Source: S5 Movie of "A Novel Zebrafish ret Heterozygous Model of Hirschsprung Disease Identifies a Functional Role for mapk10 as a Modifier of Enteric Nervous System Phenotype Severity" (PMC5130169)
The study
The authors use zebrafish carrying a ret mutation (allele hu2846, a point mutation giving a truncated, non-functional Ret receptor) as a model of Hirschsprung disease, a human gut motility disorder. They examine enteric neurons, their progenitors and gut movements in larvae with none, one or two mutant copies.

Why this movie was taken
It is one of three matching recordings of spontaneous gut motility, one per genotype (wild type, heterozygous, homozygous). This is a homozygous ret hu2846/hu2846 larva at 7 days post fertilization, lightly anaesthetised in Tricaine and lying free in an agarose trough, in lateral view. It was moved to a fresh dish the evening before so that the gut would be empty. Single greyscale panel, with no fluorescent marker described; pigment was not suppressed. Recorded at 2.5 frames per second and sped up 20 times; the printed clock runs 0 to 399 s over 500 frames (about 0.8 s per frame). Scale bar 0.5 mm. The genotype is not printed in the frames.

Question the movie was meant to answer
What movements, if any, does the gut wall make in this larva, and what are their location, direction and timing?

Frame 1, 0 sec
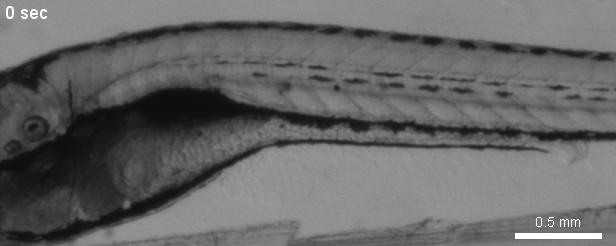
The larval gut is a muscular tube. Its wide intestinal bulb narrows into the mid-intestine and then a thin distal intestine running to the vent. An epithelium thrown into folds lines it, wrapped by circular and longitudinal smooth muscle. The dark lens roofing the bulb is probably pigmented lining over a swim bladder that holds no visible gas, unusual at this age. In normal larvae, contractions spread both ways from the mid-intestine: headward waves probably mix the contents, and ventward waves carry them along (PMC7859111). Enteric neurons and pacemaker-like interstitial cells of Cajal shape these rhythms.

Ret is the receptor through which GDNF supports enteric neural crest cells. Homozygous hu2846 larvae keep only a few enteric neurons, in the bulb, mainly because the progenitors migrate poorly (PMC7859111); none can be seen here. The recording asks what muscle, pacemaker cells and any such residual neurons can do, with the caveat that Tricaine, a sodium-channel blocker, may dampen nerve activity.

At time zero, the bulb wall shows fine, closely spaced folds that continue into the narrow gut, and no obvious food mass fills the lumen. No deep constriction stands out, but one frame cannot distinguish a resting wall from one caught mid-wave.

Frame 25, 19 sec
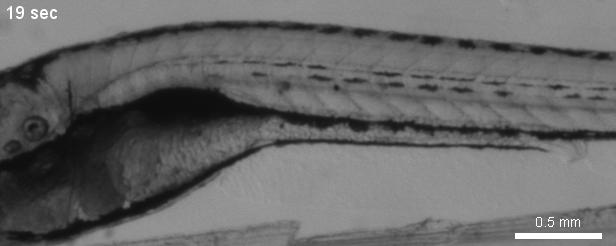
The bulb's muscle contracts even in this ret homozygote. A ring of circular muscle tightens and travels headward. It passes just ahead of the bulb–mid-intestine junction by about 2–3 s and disturbs the folds in the rear half of the bulb at 6 s. By 9 s it lies farther forward, indenting the belly side and pulling the wall from the pigmented roof, where a bright gap opens. By 12 s the gap has shifted headward by about 50 µm; by 16 s the wall has relaxed and the folds are even again. At 18–19 s the wall at the junction lifts from the ventral body wall again, the start of a second wave.

Nothing this strong crosses the narrow gut. From about 14 s, however, a short stretch of distal intestine, roughly 0.5 mm ahead of the vent, lightens, and by 19 s the lightening has spread a little toward the vent. The tube may be changing calibre or shifting its contents there.

Headward waves thus probably need little Ret-dependent innervation; muscle or interstitial pacemaker activity could drive them, though the few neurons expected in the bulb cannot be excluded.

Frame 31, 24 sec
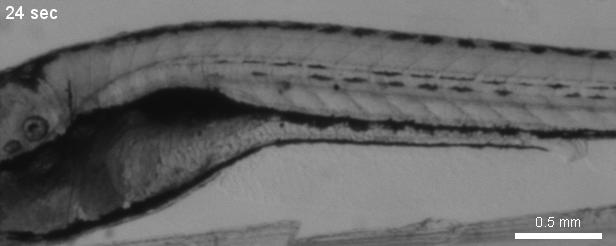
The rear bulb carries its second wave headward, in one continuous sweep from the junction. The lift seen beside the junction at 19 s moves forward rather than dying out: the pale slit under the wall closes at the junction by about 21 s because the front has passed. By 22 s the front is in the tapering rear bulb, and at 24 s it forms a belly-side notch, with coarser folds and a darker zone along the pigmented roof where circular muscle squeezes the wall. The front has covered roughly 350 µm in about 5–6 s, near 60 µm/s.

The first wave crossed the same region at 5–6 s, so the interval is about 17–18 s, though two events cannot establish a rhythm. The site fits a pacemaker region near the junction.

In the distal intestine the lightened patch extends toward the vent, advancing by roughly 0.2–0.3 mm since 14 s at about 30 µm/s. It is faint beside the bulb wave, but its orderly shift suggests weak vent-directed activity of the wall or contents.

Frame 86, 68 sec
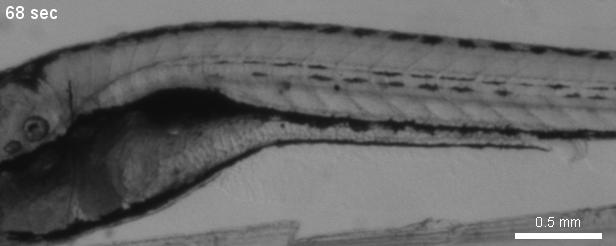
The bulb's circular muscle keeps firing headward waves. The belly-side wall was indented in the rear bulb at 24 s. By 31 s the disturbance lay farther forward, where the wall pulled off the pigmented roof and opened a bright gap. From about 35 s the wall beside the junction lifts again, and the third ring runs through the rear bulb at 39–41 s to stand mid-bulb at 46 s. The folds are relaxed at 53 s, just as the fourth wave begins at the junction; it notches the rear bulb at 60 s, and now at 68 s the roof gap lies farther forward, with orderly folds restored behind it.

Comparable phases recur about every 17–19 s, which strengthens the earlier interval estimate. Such regularity from one region suggests a pacemaker, probably interstitial cells or the muscle itself, with electrical coupling carrying the wave forward; residual neurons remain possible.

The lightened patch near the vent fades by about 28 s and does not return in this interval. The activity seen here is thus almost entirely headward, suited to mixing the contents rather than expelling them.

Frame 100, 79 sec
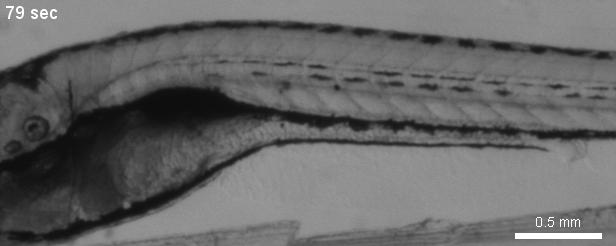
One headward wave finishes and the next arises from the bulb–mid-intestine junction. The roof gap seen at 68 s is gone by 69 s as the forward circular muscle relaxes. By 72–73 s the wall just ahead of the junction draws away from the ventral body wall as a thin pale slit, which lengthens headward by 75 s. At 77 s the contraction deepens into a belly-side notch in the rear bulb, which has moved about 70 µm farther forward by 79 s.

The slit probably marks shallow shortening of circular muscle in the narrow rear bulb; the same front deepens as excitation spreads into the wider part. The second wave, which began at 18–19 s, opened in the same way, so the slit and the notch are successive positions of one travelling contraction.

The rear-bulb notch recurs about 18 s after the one at 60 s, supporting a regular pacemaker, myogenic or interstitial. The gut toward the vent shows no travelling constriction.

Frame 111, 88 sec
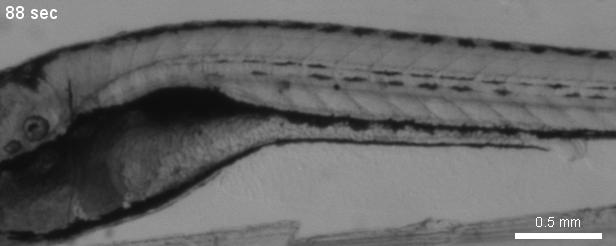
The circular muscle carries this wave headward through the bulb, and the wave fades there. The belly-side notch moves forward from 79 s, becoming shallower by 84 s and barely visible by 86 s, after roughly 160 µm of further travel at about 20–25 µm/s, slower than in the narrow rear bulb. As it weakens, the roof-side wall pulls off the pigmented lining at 83 s, most clearly at 84 s, and settles back by 88 s. The gap lies slightly forward of the notch, as expected of a single contracting ring around a tilted tube. Even folds return behind it as the muscle relaxes.

Excitation probably weakens and slows as it spreads into the wider bulb, though forward pigment could hide the last part of the wave. The roof gap is widest about 18 s after its previous maximum near 66 s, so the pacing remains regular whether myogenic or interstitial. At 88 s the junction shows no clear new slit, and the gut toward the vent shows no travelling constriction.

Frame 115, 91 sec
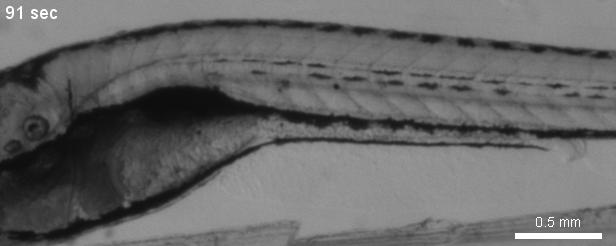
The junction region fires again, almost as soon as the previous wave has died away in the bulb. Late in the 88 s second, the belly-side wall just ahead of the mid-intestine begins to lift off the ventral body wall. The pale slit is clear by 89 s and wider by 91 s, and its headward end has advanced by roughly 50 µm. Along the roof side the same stretch darkens and its folds blur, giving it a sharp edge against the brighter junction, so circular muscle is probably tightening around the whole tube.

The equivalent slit opened at 72–73 s, so this start comes about 16 s later, and the one at 19 s falls near the same schedule. Repeated onset at one site, in the same order, favours a local pacemaker over randomly placed muscle twitches, but cannot separate interstitial from myogenic pacing. No deep notch has formed yet, and nothing travels toward the vent.

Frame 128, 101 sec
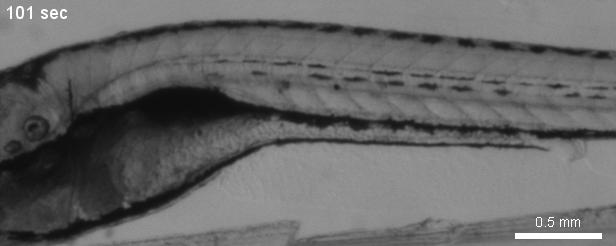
The slit at the junction develops into another complete headward contraction, so the 91 s onset was a true wave start. Circular muscle tightens progressively toward the head: the pale slit under the rear bulb lengthens through 92–94 s, while a dark zone opens between the gut and the pigmented roof, so the tube narrows from both sides. By 96 s the ring has deepened into a belly-side notch. It edges forward by 98 s and is a shallower disturbance by 100–101 s, roughly 50–100 µm from where it formed. Behind it the muscle relaxes, the slit closes from 98 s, and even folds return.

The notch follows the one at 77 s by about 19 s, again in the same order, which supports a stable pacemaker near the junction with local muscle-to-muscle spread. It still cannot separate interstitial from muscle pacing, or exclude residual neurons. The forward roof gap has not clearly appeared by 101 s, and no travelling constriction is evident toward the vent.

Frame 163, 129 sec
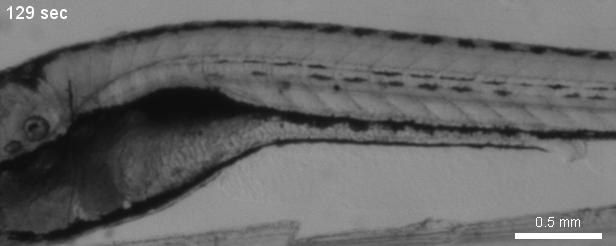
The bulb completes another contraction cycle and is well into the next, so the junction pacemaker holds its rhythm. By 106 s the muscle behind the previous wave has relaxed and even folds return. A new slit lifts the wall at the junction from about 107 s, the rear bulb darkens along its roof side by 111 s, and the ring has deepened into a belly-side notch by 115 s, about 19 s after the one at 96 s. At 120 s it is shallower and farther headward. Orderly folds are back in the bulb by 124 s, when the junction is already lifting again; by 129 s this next front is running through the rear bulb. Notches at 77, 96 and 115 s make roughly three waves per minute, steady enough to suggest intrinsic muscle or interstitial pacing.

From about 121 s the same short stretch of distal intestine that lightened at 14–28 s lightens again, and within about 6 s the change spreads roughly 0.2 mm toward the vent. This looks like a second weak, vent-directed event, out of step with the bulb's rhythm; it could be a change of calibre or moved contents.

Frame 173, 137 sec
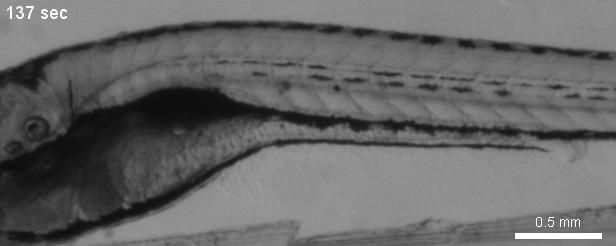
The wave seen in the rear bulb at 129 s travels on: circular muscle carries the contraction headward, just as in earlier cycles. The belly-side notch is distinct by 131–132 s and moves steadily forward through 136 s, covering roughly 115 µm at about 20 µm/s, then is nearly lost by 137 s. Near the junction, the wall relaxes behind it, and even folds return from about 133 s. That slow, orderly spread suits excitation passing from muscle cell to muscle cell.

The roof gap opens at 133 s ahead of the notch, widens by 135–136 s and persists, smaller, at 137 s, so the forward wall has not fully relaxed. The notch follows the 115 s one by about 16–17 s. The gap returns about 51 s, or three cycles, after the one at 84 s, which fits continued regular pacing, myogenic or interstitial.

In the distal intestine the lightened stretch returns to normal in its forward part by about 132 s but lingers nearer the vent. No deep constriction crosses the narrow gut.

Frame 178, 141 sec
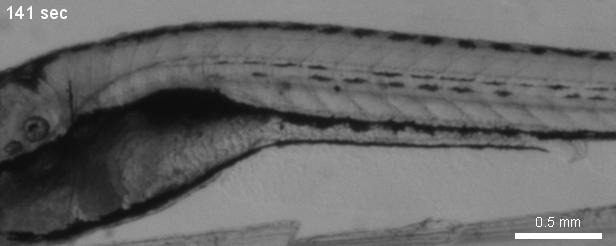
The bulb hands over from one contraction cycle to the next: the forward circular muscle relaxes as the junction fires again. The roof-side gap shrinks at 138 s and is gone by 139 s as the wall settles back against the pigmented lining. From about 139–140 s, curved folds and a darker rounded zone stand out in the forward bulb, and a faint belly-side disturbance continues forward of the lost notch, so the fading wave probably reaches farther headward than the notch alone showed, although passive rebound or shifting fluid could also rearrange these folds.

At 140 s the wall at the bulb–mid-intestine junction begins to lift from the ventral body wall, and a thin pale slit is clear by 141 s. The roof side also brightens and gains a sharper edge there, which suggests that circular muscle is narrowing the tube from both sides. This onset comes about 51 s after the 89 s one, matching three cycles of roughly 17 s. That fits steady local pacing, myogenic or interstitial. No notch has formed yet, and the last of the lightening near the vent fades at about 141 s.

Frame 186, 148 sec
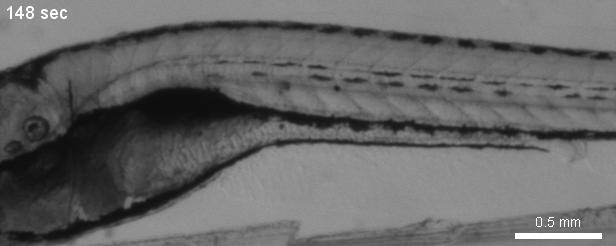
The bulb is active at both ends: the rear circular muscle builds the next contraction while the forward wall is still moving. After the slit at 141 s, the stretch just ahead of the mid-intestine junction narrows. By 147–148 s its roof side is darker and its folds are blurred and indented, as in earlier waves before or around the notch stage. A distinct belly-side notch is not yet clear, so headward travel of this wave remains to be shown.

In the forward bulb, the epithelium forms regular parallel pleats from about 144 s, and a bright gap beside its front belly-side edge enlarges through 145–148 s. The wall there is pulling away from its neighbours, which supports the idea that the previous wave's influence reaches the front of the bulb. Late circular contraction could do this, but so could longitudinal shortening or fluid pushed by the rear contraction. Nothing travels toward the vent.

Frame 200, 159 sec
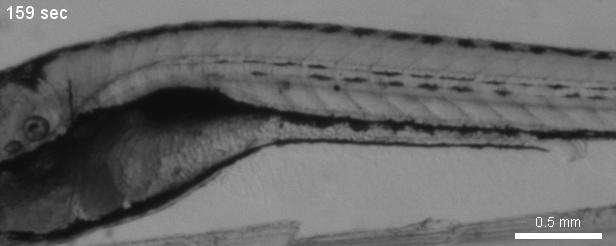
The rear bulb's circular muscle completes another headward wave, confirming that the tightening at 148 s was a true wave. The belly-side notch is clear by 149 s, about 17–18 s after the one at 131–132 s. It moves forward by roughly 50 µm by 152 s, when the wall pulls off the pigmented roof. That gap widens at 153 s and shifts slightly headward by 155 s, so the ring is still advancing as the notch fades. By 157 s the muscle has relaxed, the gap is gone and even folds return.

The gap at the front belly-side edge of the bulb shrinks from 152 s, while the new ring is still advancing. This fits a late effect of the previous wave better than fluid pushed by the new one.

At 159 s a thin pale slit begins to lift the wall near the mid-intestine junction, about 18 s after the 141 s onset, so the local pacing, myogenic or interstitial, probably continues. Nothing travels toward the vent.

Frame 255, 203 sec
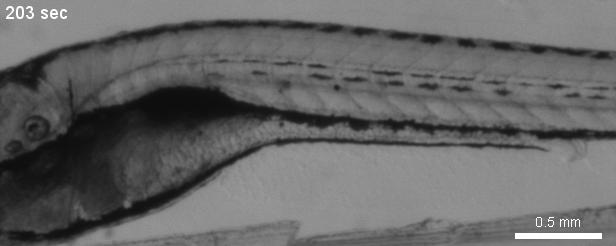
The bulb keeps cycling through headward contractions at an almost unchanged pace. The slit at 159 s heralded a wave: by 166 s circular muscle indents the belly-side wall of the rear bulb, and from 170 to 173 s the wall farther forward is pulled off the pigmented roof. The next wave lifts the junction wall at about 175 s, so that by 180 s, when orderly folds are back in the forward bulb, its front is already in the rear bulb. The roof gap reopens at nearly the same place at 188 s and is gone by 196 s, when the junction is lifting for a third time; a new belly-side notch stands in the rear bulb at 203 s.

The notches at 166 and 203 s are 37 s apart, or two cycles of about 18 s with the 188 s wave between them, and each ring can be followed headward. Relaxation at the front thus overlaps the start of the next wave behind it. A rhythm holding beyond three minutes without evident fatigue fits intrinsic pacing, interstitial or muscular, although residual neurons remain possible. The distal gut stays quiet.

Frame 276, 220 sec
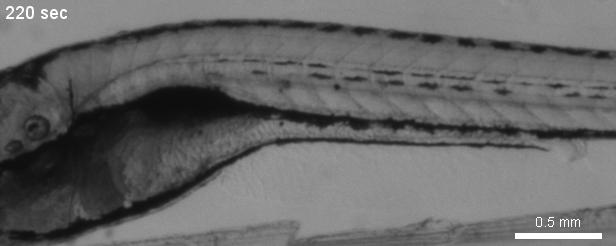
The rear bulb's circular muscle finishes one headward wave and brings the next to the same stage, so this interval spans almost exactly one pacemaker cycle. The belly-side notch of 203 s lies roughly 50–100 µm farther forward at 206 s, when the wall pulls off the pigmented roof. That gap is fainter at 208 s, then gone by 211 s. The wave has not ended: its belly-side disturbance runs on into the front of the bulb until about 215 s, one of the farther-reaching waves so far, while the folds behind it are even.

The junction wall begins to lift again at 212–214 s, before the front of the bulb has settled. By 217 s the slit is clear, and by 220 s a notch has formed at its headward end, close to the 203 s position, while the roof side darkens. The larva's trunk shifts slightly at about 212–217 s, but the slit has its usual form and place. The 17 s return to one site and phase fits a fixed pacemaker region with recovery between firings, whether interstitial or muscular; residual neurons remain possible. No constriction is seen travelling toward the vent.

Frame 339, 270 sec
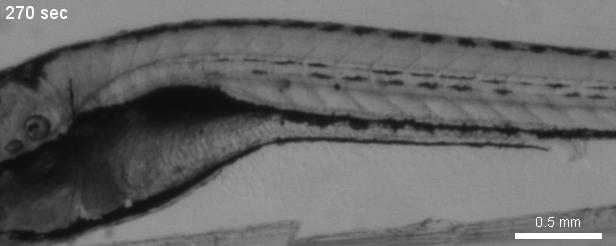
The pacemaker keeps time while the waves it launches begin to vary in strength. The notch of 220 s goes little farther: it stalls in the rear bulb and is lost by about 223 s, with no roof gap, so this contraction fails to cross the bulb. The next starts on schedule at the junction near 230 s, runs through the rear bulb at 236–238 s and reaches the forward bulb at 243–249 s. Another begins near 247 s; it is faint in the rear bulb at 252–254 s but forms a clear notch mid-bulb at 258–260 s. A third lifts off near 263 s, and at 270 s its weak front lies in the rear bulb.

Successive fronts pass one point in the rear bulb 17–18 s apart, unchanged from before. Pacing and spread thus seem partly separate: the junction region fires each time, but the muscle ahead does not always follow. Weaker coupling, incomplete recovery, the deepening effect of Tricaine or a small change in the larva's posture at 212–217 s could explain the failure. No constriction travels toward the vent.

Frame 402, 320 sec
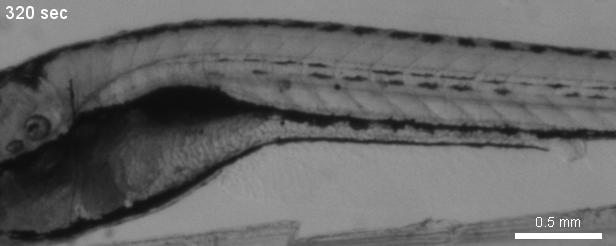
The junction region keeps firing on schedule, but the first two waves here die out in the bulb. The weak front in the rear bulb at 270 s disappears by about 273 s. The next opens a slit at the junction from 280 s and indents the rear bulb at 285–288 s, then stops by about 290 s without reaching the forward wall. The third starts at 298 s with a clear slit, and this one succeeds: a deep belly-side notch stands mid-bulb at 305–311 s, and the front of the bulb is still moving at 313–316 s. By then the junction is lifting for a further wave, whose slit lies under the rear bulb at 320 s.

Fronts pass the same rear-bulb point about 16–18 s apart, so the pacemaker has neither slowed nor skipped. What varies is how far each contraction spreads, and the return of a full wave argues against simple fatigue. Varying excitability of the muscle ahead, or uneven conduction, are possible reasons. Persistence beyond five minutes suits interstitial or muscle pacing, with residual neurons not excluded. No constriction is evident toward the vent.

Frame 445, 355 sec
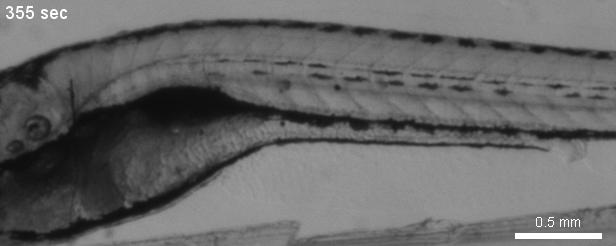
The rear bulb launches two more waves after a full one, at the usual pace but with unequal reach. The wave under way at 320 s forms a distinct belly-side notch at 323–327 s, and by 330–332 s the wall farther forward has pulled off the pigmented roof. The next lifts the junction wall at about 333 s and makes only a shallow notch in the rear bulb at 337–340 s, which fades there without a roof gap, so the forward folds stay regular. Another starts at about 350 s and its faint front is in the rear bulb at 353–355 s.

Fronts thus pass the rear bulb at about 320, 337 and 353 s, still 16–17 s apart. Counting roof gaps alone would suggest a longer cycle, because the stalled wave opens none. At 355 s a gap begins to open only about 3 s after the front passed the rear bulb, when 8–9 s is usual, and just as the larva's trunk shifts slightly. That movement, rather than the ring itself, probably pulled the wall away. No constriction is evident toward the vent.

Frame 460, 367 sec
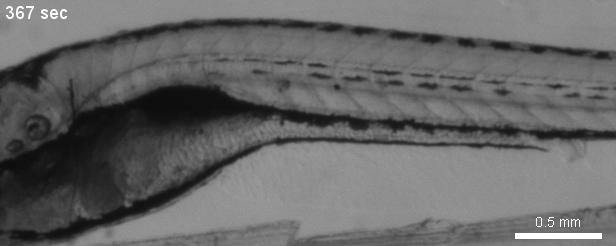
The forward bulb resettles and the junction fires again on time. The wall stands farthest off the pigmented roof at 356–357 s, is settling back at 359 s, and lies against it by 361 s. This gap followed a small shift of the trunk that also moved tissue at the front edge of the bulb, so it marks posture at least as much as the wave then fading in the bulb. Orderly folds spread through the rear bulb, and a darker rounded zone with curved folds stands out farther forward.

From about 366 s the wall beside the junction begins to lift faintly, some 16–17 s after the previous onset, so the apparent rest is the ordinary interval between waves and the pacemaker has not slowed.

In the distal intestine, the short stretch that lightened at 14–28 s and 121–141 s begins to lighten for a third time at about 364 s. Its return at the same place suggests a real, weak event of the wall or its contents there, again unrelated in timing to the bulb waves.

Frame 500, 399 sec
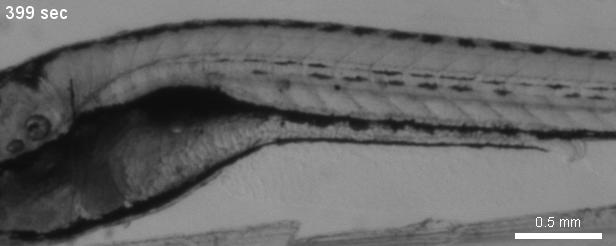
The bulb's muscle keeps contracting to the end of the recording at an essentially unchanged pace. The wave that began near 366 s passes the rear bulb at 369–373 s, makes a mid-bulb notch at 375–377 s and pulls the forward wall off the pigmented roof at 377–379 s. The wall has settled back by 383 s. A thin slit under the rear bulb at 388 s announces the last wave, which notches mid-bulb at 395 s and opens the roof gap at 397–399 s. These two waves pass the rear bulb about 19 s apart, within the spread of earlier cycles, so neither Tricaine nor fatigue has visibly slowed the pacemaker.

In the distal intestine the third lightening spreads toward the vent, by roughly 0.2 mm between 364 and 374 s, and ends by about 377 s. Three such events in nearly seven minutes, each running the same way, suggest that weak vent-directed activity survives there, though it could instead be contents moved passively. The strong, regular movement is the headward wave of the bulb, which would mix rather than expel.

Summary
The gut's smooth muscle contracts rhythmically in this ret homozygote; such larvae keep only a few enteric neurons, in the bulb (PMC7859111). Each wave starts at or just ahead of the bulb–mid-intestine junction. The wall lifts from the ventral body wall as a shallow slit, and the same front deepens into a belly-side notch as it enters the wider bulb. A full wave travels headward about 0.5 mm in 12–15 s, averaging 35–40 µm/s and slowing to 20–25 µm/s in mid-bulb. It often pulls the forward wall off the pigmented roof before the muscle relaxes.

Twenty-three fronts pass one rear-bulb point in 399 s, on average 17.5 s apart (standard deviation 1 s), with no slowing. Strength does vary: waves at about 217, 269, 285 and 337 s stall in the rear bulb. A local pacemaker with spread between muscle cells would explain this. Whether interstitial cells or muscle set the pace is unknown, and residual neurons remain possible.

The distal intestine is nearly still. Three times (14–28, 121–141 and 364–377 s) a short stretch about 0.3–0.5 mm ahead of the vent lightens, and the change spreads roughly 0.2 mm toward the vent.

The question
The movie answers this clearly for the bulb: headward waves from near the junction, about 3.4 per minute throughout, most but not all crossing the bulb. Good examples are at 18–31, 71–88, 141–158 and 298–316 s; a stalled one is at 333–340 s. For the distal gut it shows no strong constriction, only the three faint vent-directed changes, whose cause (wall or contents) cannot be told. The matching wild-type recording shows vent-directed waves along the mid and distal gut about every 35–40 s. The heterozygote shows comparable events about every 40 s over shorter stretches, with headward bulb waves about every 17 s. The clearest difference is therefore the sparse vent-directed activity. With one tricaine-treated larva per genotype and no neuron marker, this is suggestive only. Both siblings have a gas-filled swim bladder and this larva does not, so general condition or body geometry may also contribute.

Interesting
1. Steady pace, variable reach. The junction fires regularly, yet four waves between 212 and 340 s stall in the rear bulb and full ones return. I am confident of both observations, not of the cause. Calcium imaging of muscle and interstitial cells, with gap-junction or Ano1 blockers, would separate failed conduction from weak muscle.

2. Faint vent-directed events. They recur at one site in the same order and are absent from the trunk muscle above, so they are probably real; whether the wall contracts is uncertain. Lumen tracer beads and muscle calcium imaging, in larvae scored for enteric neurons, would decide.

3. Forward-bulb response. Some waves run on into the front of the bulb (about 138–145 and 209–215 s), and folds and a front-edge gap change there until about 152 s. Active contraction, longitudinal shortening and displaced fluid all remain possible, so confidence is low. Pigment-suppressed larvae with muscle calcium imaging would distinguish them.

